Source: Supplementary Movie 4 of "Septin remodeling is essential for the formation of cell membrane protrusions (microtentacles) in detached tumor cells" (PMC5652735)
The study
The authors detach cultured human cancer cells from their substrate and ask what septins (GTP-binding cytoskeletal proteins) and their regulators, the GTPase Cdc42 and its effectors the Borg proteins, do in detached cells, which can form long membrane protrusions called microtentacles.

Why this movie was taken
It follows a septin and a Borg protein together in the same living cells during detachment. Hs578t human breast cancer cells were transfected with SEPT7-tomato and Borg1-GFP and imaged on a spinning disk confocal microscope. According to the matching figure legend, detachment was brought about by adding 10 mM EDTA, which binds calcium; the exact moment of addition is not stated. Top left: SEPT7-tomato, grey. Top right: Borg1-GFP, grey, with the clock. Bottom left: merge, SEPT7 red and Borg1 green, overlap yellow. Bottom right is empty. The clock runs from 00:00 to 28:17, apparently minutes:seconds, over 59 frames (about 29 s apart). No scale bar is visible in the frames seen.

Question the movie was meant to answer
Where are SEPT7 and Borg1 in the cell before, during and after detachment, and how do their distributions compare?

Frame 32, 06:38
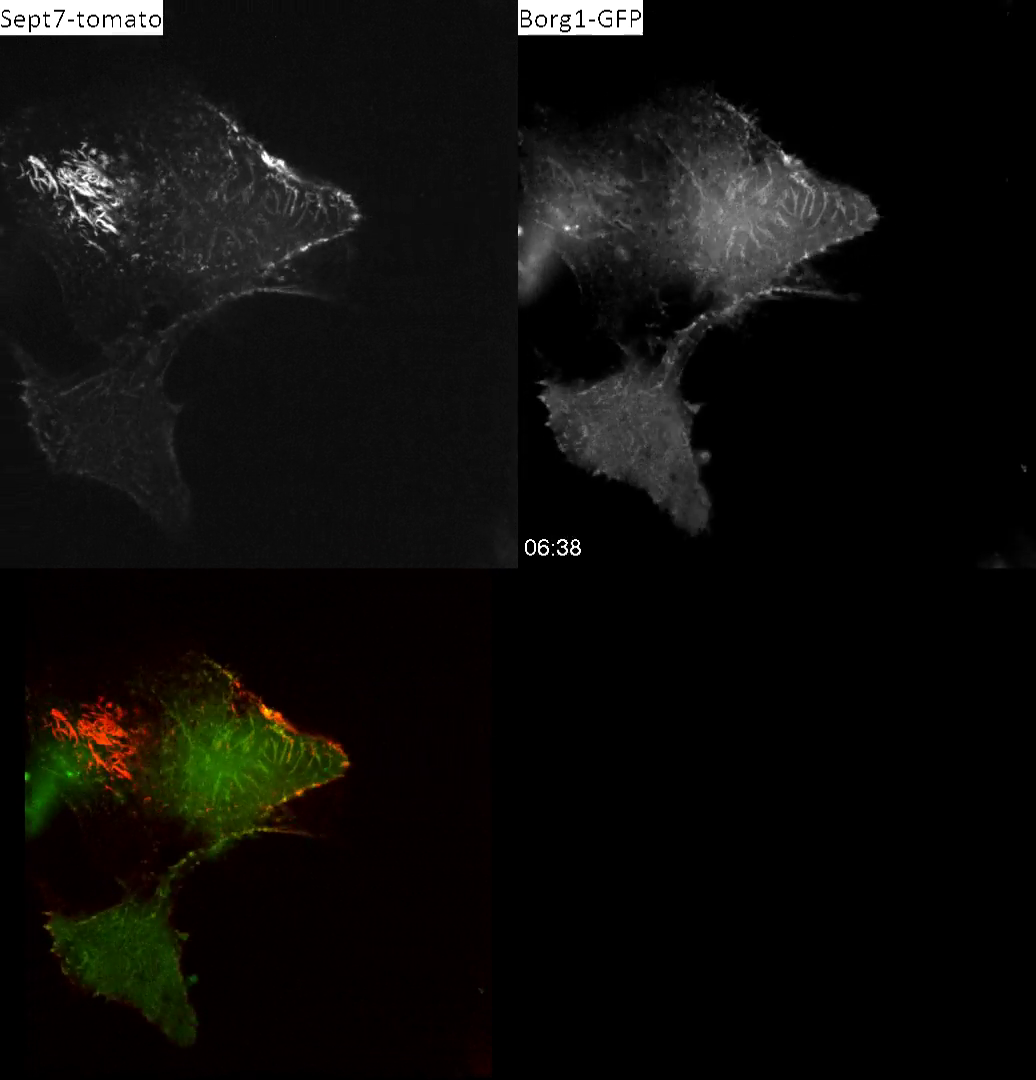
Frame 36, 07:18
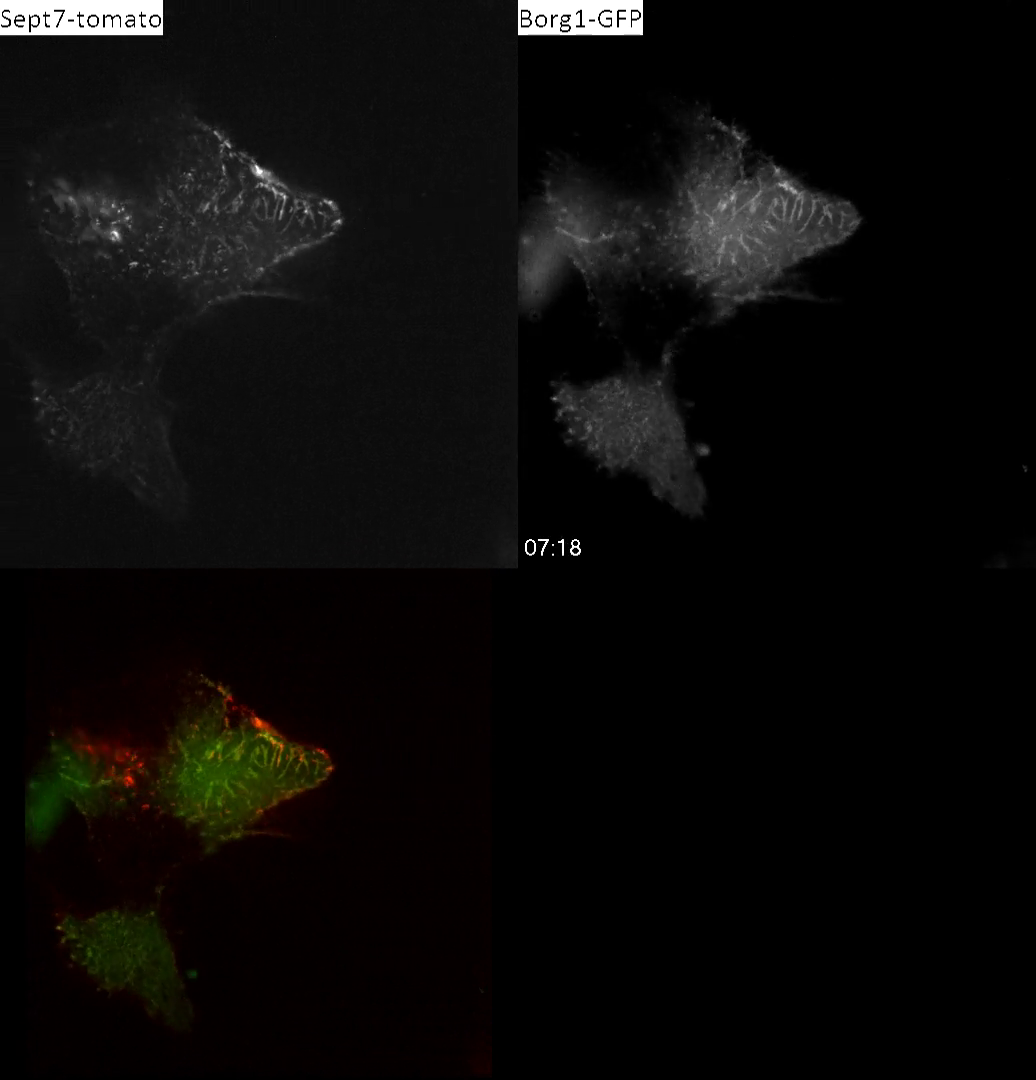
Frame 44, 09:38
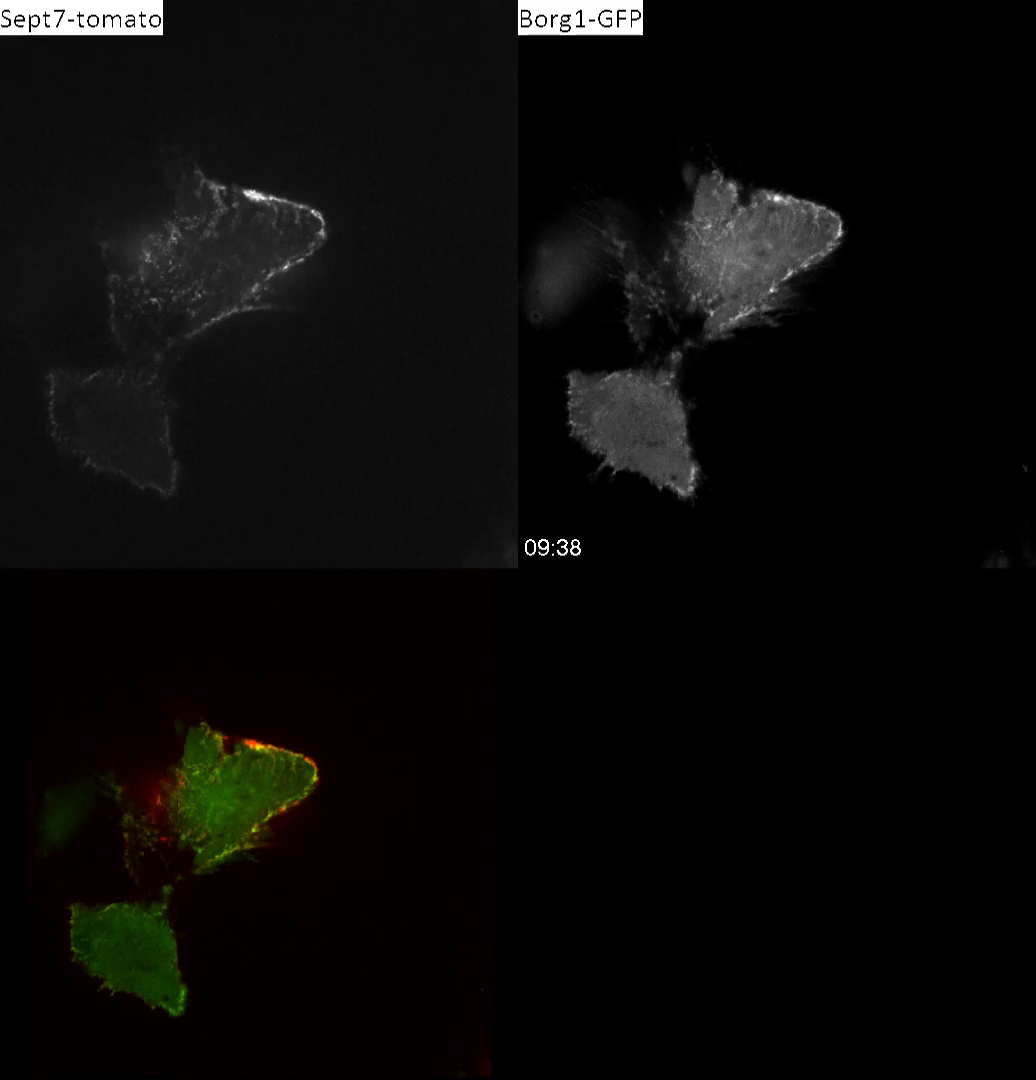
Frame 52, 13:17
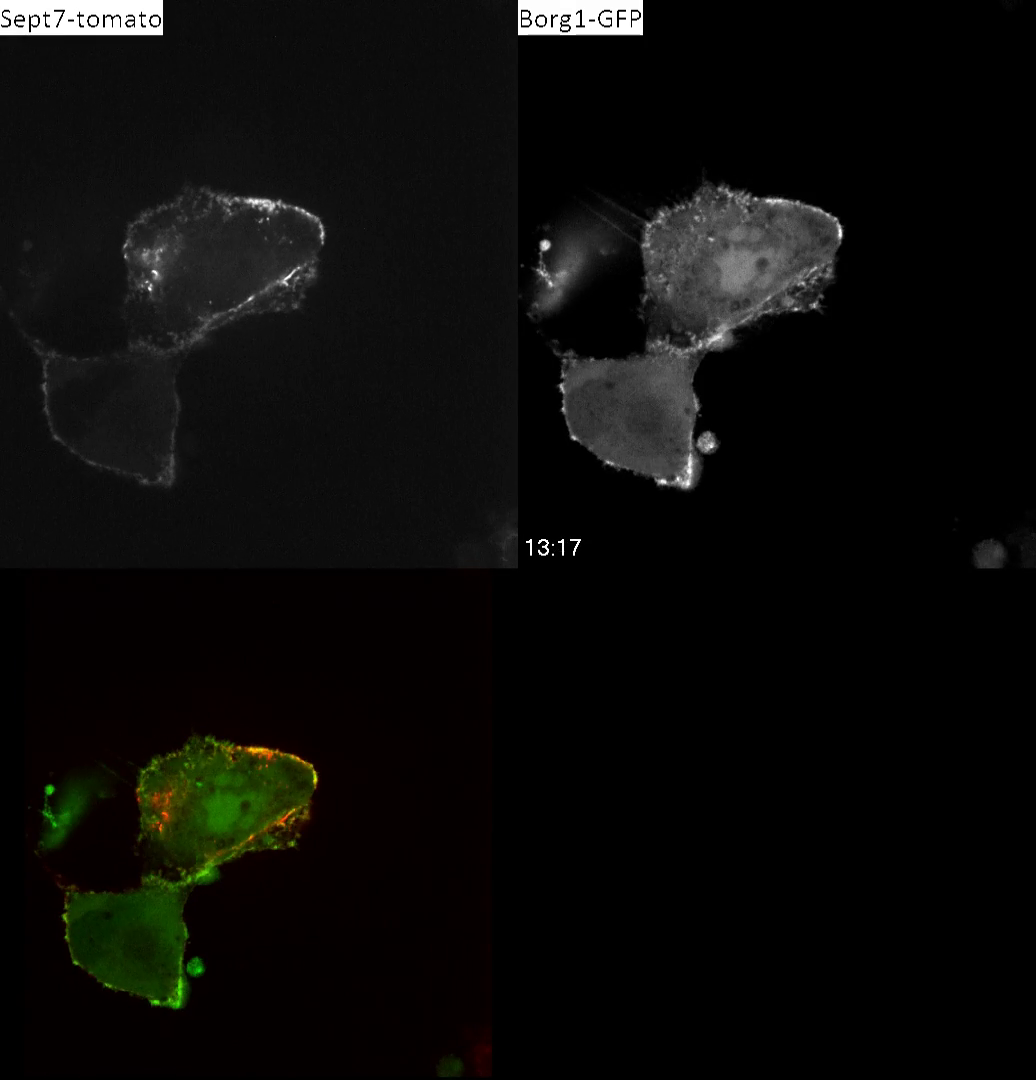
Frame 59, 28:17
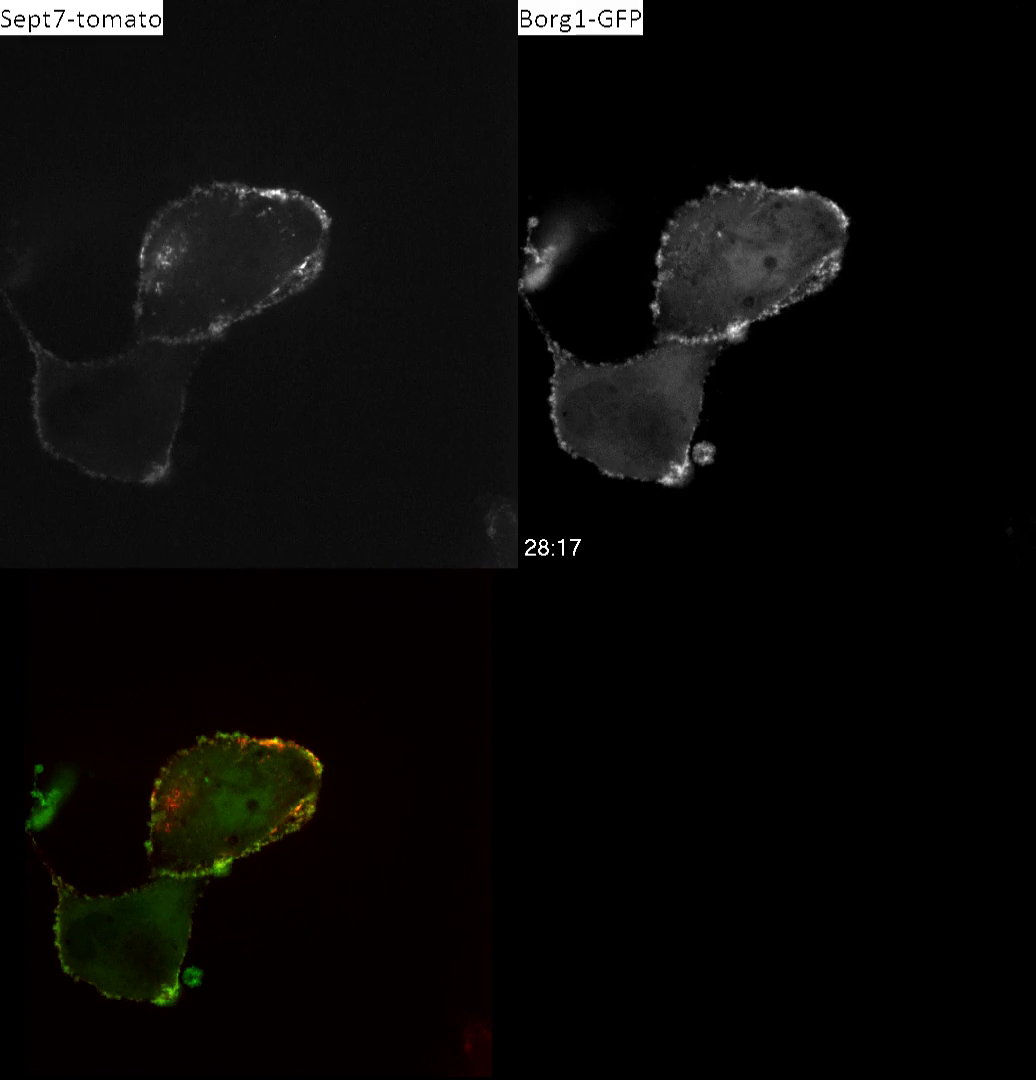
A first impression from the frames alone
A thin beaded strand carrying both proteins becomes visible late, when rounding is nearly over. Seen: the lower cell's corner bears only a short spike at 17:47, a longer point at 21:17, and a continuous beaded strand to the neighbour at 25:17 and 28:17, with a faint SEPT7 line as well as Borg1. The last note treats it as a residual tether. Inference: its late appearance also allows a tether newly drawn out as the cells move apart, a microtentacle-like protrusion that touched the neighbour, or a nanotube-like bridge. It is the best candidate here for a long thin protrusion containing the septin-Borg pair in nearly detached cells. An old tether moving into the optical section remains quite possible.

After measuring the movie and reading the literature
Late bridge between cells is an old tether
A single beaded thread carrying a septin and its partner Borg1 seems to appear late between two rounding cancer cells, but the septin channel shows it at least seven minutes earlier, and it is most likely a leftover from when the cells were still spread.

When spread cells lose their grip they round up, and corners that still touch a neighbour are often pulled into thin threads. The question was whether one beaded thread carrying SEPT7 and Borg1, seen late in this movie, is such a leftover or something newly made. The decisive test, a z-stack, does not exist, and the next best, following the thread through every frame, fails in frames 41-45. The answer is therefore an inference about one thread.

The thread is real: in 6 of 6 late frames it stands 6-13 grey levels above its surroundings in SEPT7, where control searches give at most 1.12. But it does not appear late. The Borg1 panel is clipped to black, which hides a weak thread. In SEPT7 it exceeds controls in 8 of 8 frames from 10:25 to 13:47, some weakly, and spans the gap at 13:17. Earlier still, the lower cell's corner narrows to a peak carrying both proteins, then continues as a blurred SEPT7 line on the same diagonal in 8 of 8 frames 33-40.

Between 10:25 and 13:47 the thread flickers, and its changes follow those of an independent structure in the neighbour going in and out of focus (0.89, p=0.007, 7 steps). That is how an existing thread near the edge of the optical section would behave. Against this, over the longer span its contrast mainly rises with time (0.91), and once that is allowed for the focus link is weak (0.18). Its angle and reach also change at the end. An old tether that was later stretched or straightened fits; a new one drawn out during the gap is not excluded.

The SEPT7 is not green light leaking into red: two nearby fibres with equal or greater Borg1 contrast have almost none. This does not show that septin picks out some tethers, because those fibres have the neighbour's own red-to-green ratio and are probably its fibres. In Movie 1 tethers seen in DIC carry no visible SEPT7-GFP, judged by eye.

The paper uses this movie for septins and Borgs at the base of microtentacles; its matching figure shows another cell and no strand. Retraction fibres left by rounding cells are known (PMC10165398). What remains is one tether with septin and Borg1 along its shaft: an ordinary structure with two labels.

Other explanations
1. Thread drawn out anew between frames 41 and 46, or an old thread much extended later: about 14%. For: 5 unresolved frames, the rise with time, the later change of angle. Against: a line on the same diagonal before and after; nothing is seen growing.
2. Microtentacle that touched the neighbour: about 4%. For: the paper studies them in this cell line. Against: no advancing tip in any frame viewed; SEPT7 runs along the shaft, whereas the paper shows it at the base. No tubulin label, so not excluded.
3. Nanotube with open continuity: about 2% beyond a tether; continuity and free suspension are untested, and a tether formed as cells part could be one.
4. Bleed-through or display artefact: about 1%. In 6 of 6 fibre measurements (2 fibres, 3 frames) a Borg1 contrast of 4.2-15.8 comes with SEPT7 of only -0.05 to 0.81 (null sd 0.3), against 4.2-5.7 on the strand.
5. Cytokinetic bridge: under 1%; a broad corner, no midbody seen.

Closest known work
Nearest, PMC10165398 (opened): HeLa cells leave retraction fibres as they round during Accutase detachment; EDTA detachment also tested. Same: thin residual fibres after de-adhesion. Differs: no septin or Borg in the passages found. What is left as new: only that one such tether carries SEPT7 and Borg1.
PMC5652735 (opened, source): septins and Borgs at protrusion bases.
PMC13237313 (opened): review; cell dislodgement as one of two ways nanotubes form, with Cdc42 at their base. Differs: no septin in the passages found.
PMC6702736 (opened): septin stabilises cytokinetic bridges in detached fibroblasts. Differs: a division bridge.
PMC10281262 and PMC6345803 (abstracts only): septins bind membranes of micrometre curvature.

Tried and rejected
Bleed-through: rejected by 2 Borg1-only fibres. Misregistration: about 0.2 px. Repeated frames: none in 40-59. Hand-set corner: results hold when it is moved 5 px. Closing the gap in frames 41-45 by averaging: failed. Focus as explanation of the whole rise: failed (partial 0.18); it holds only for the flicker in frames 46-53. Septin as marker of a tether class: withdrawn, since fibre ratios match the neighbour. SEPT7 on tethers in Movie 1: none seen. Literature searches on septin with nanotubes or retraction fibres: no direct match.

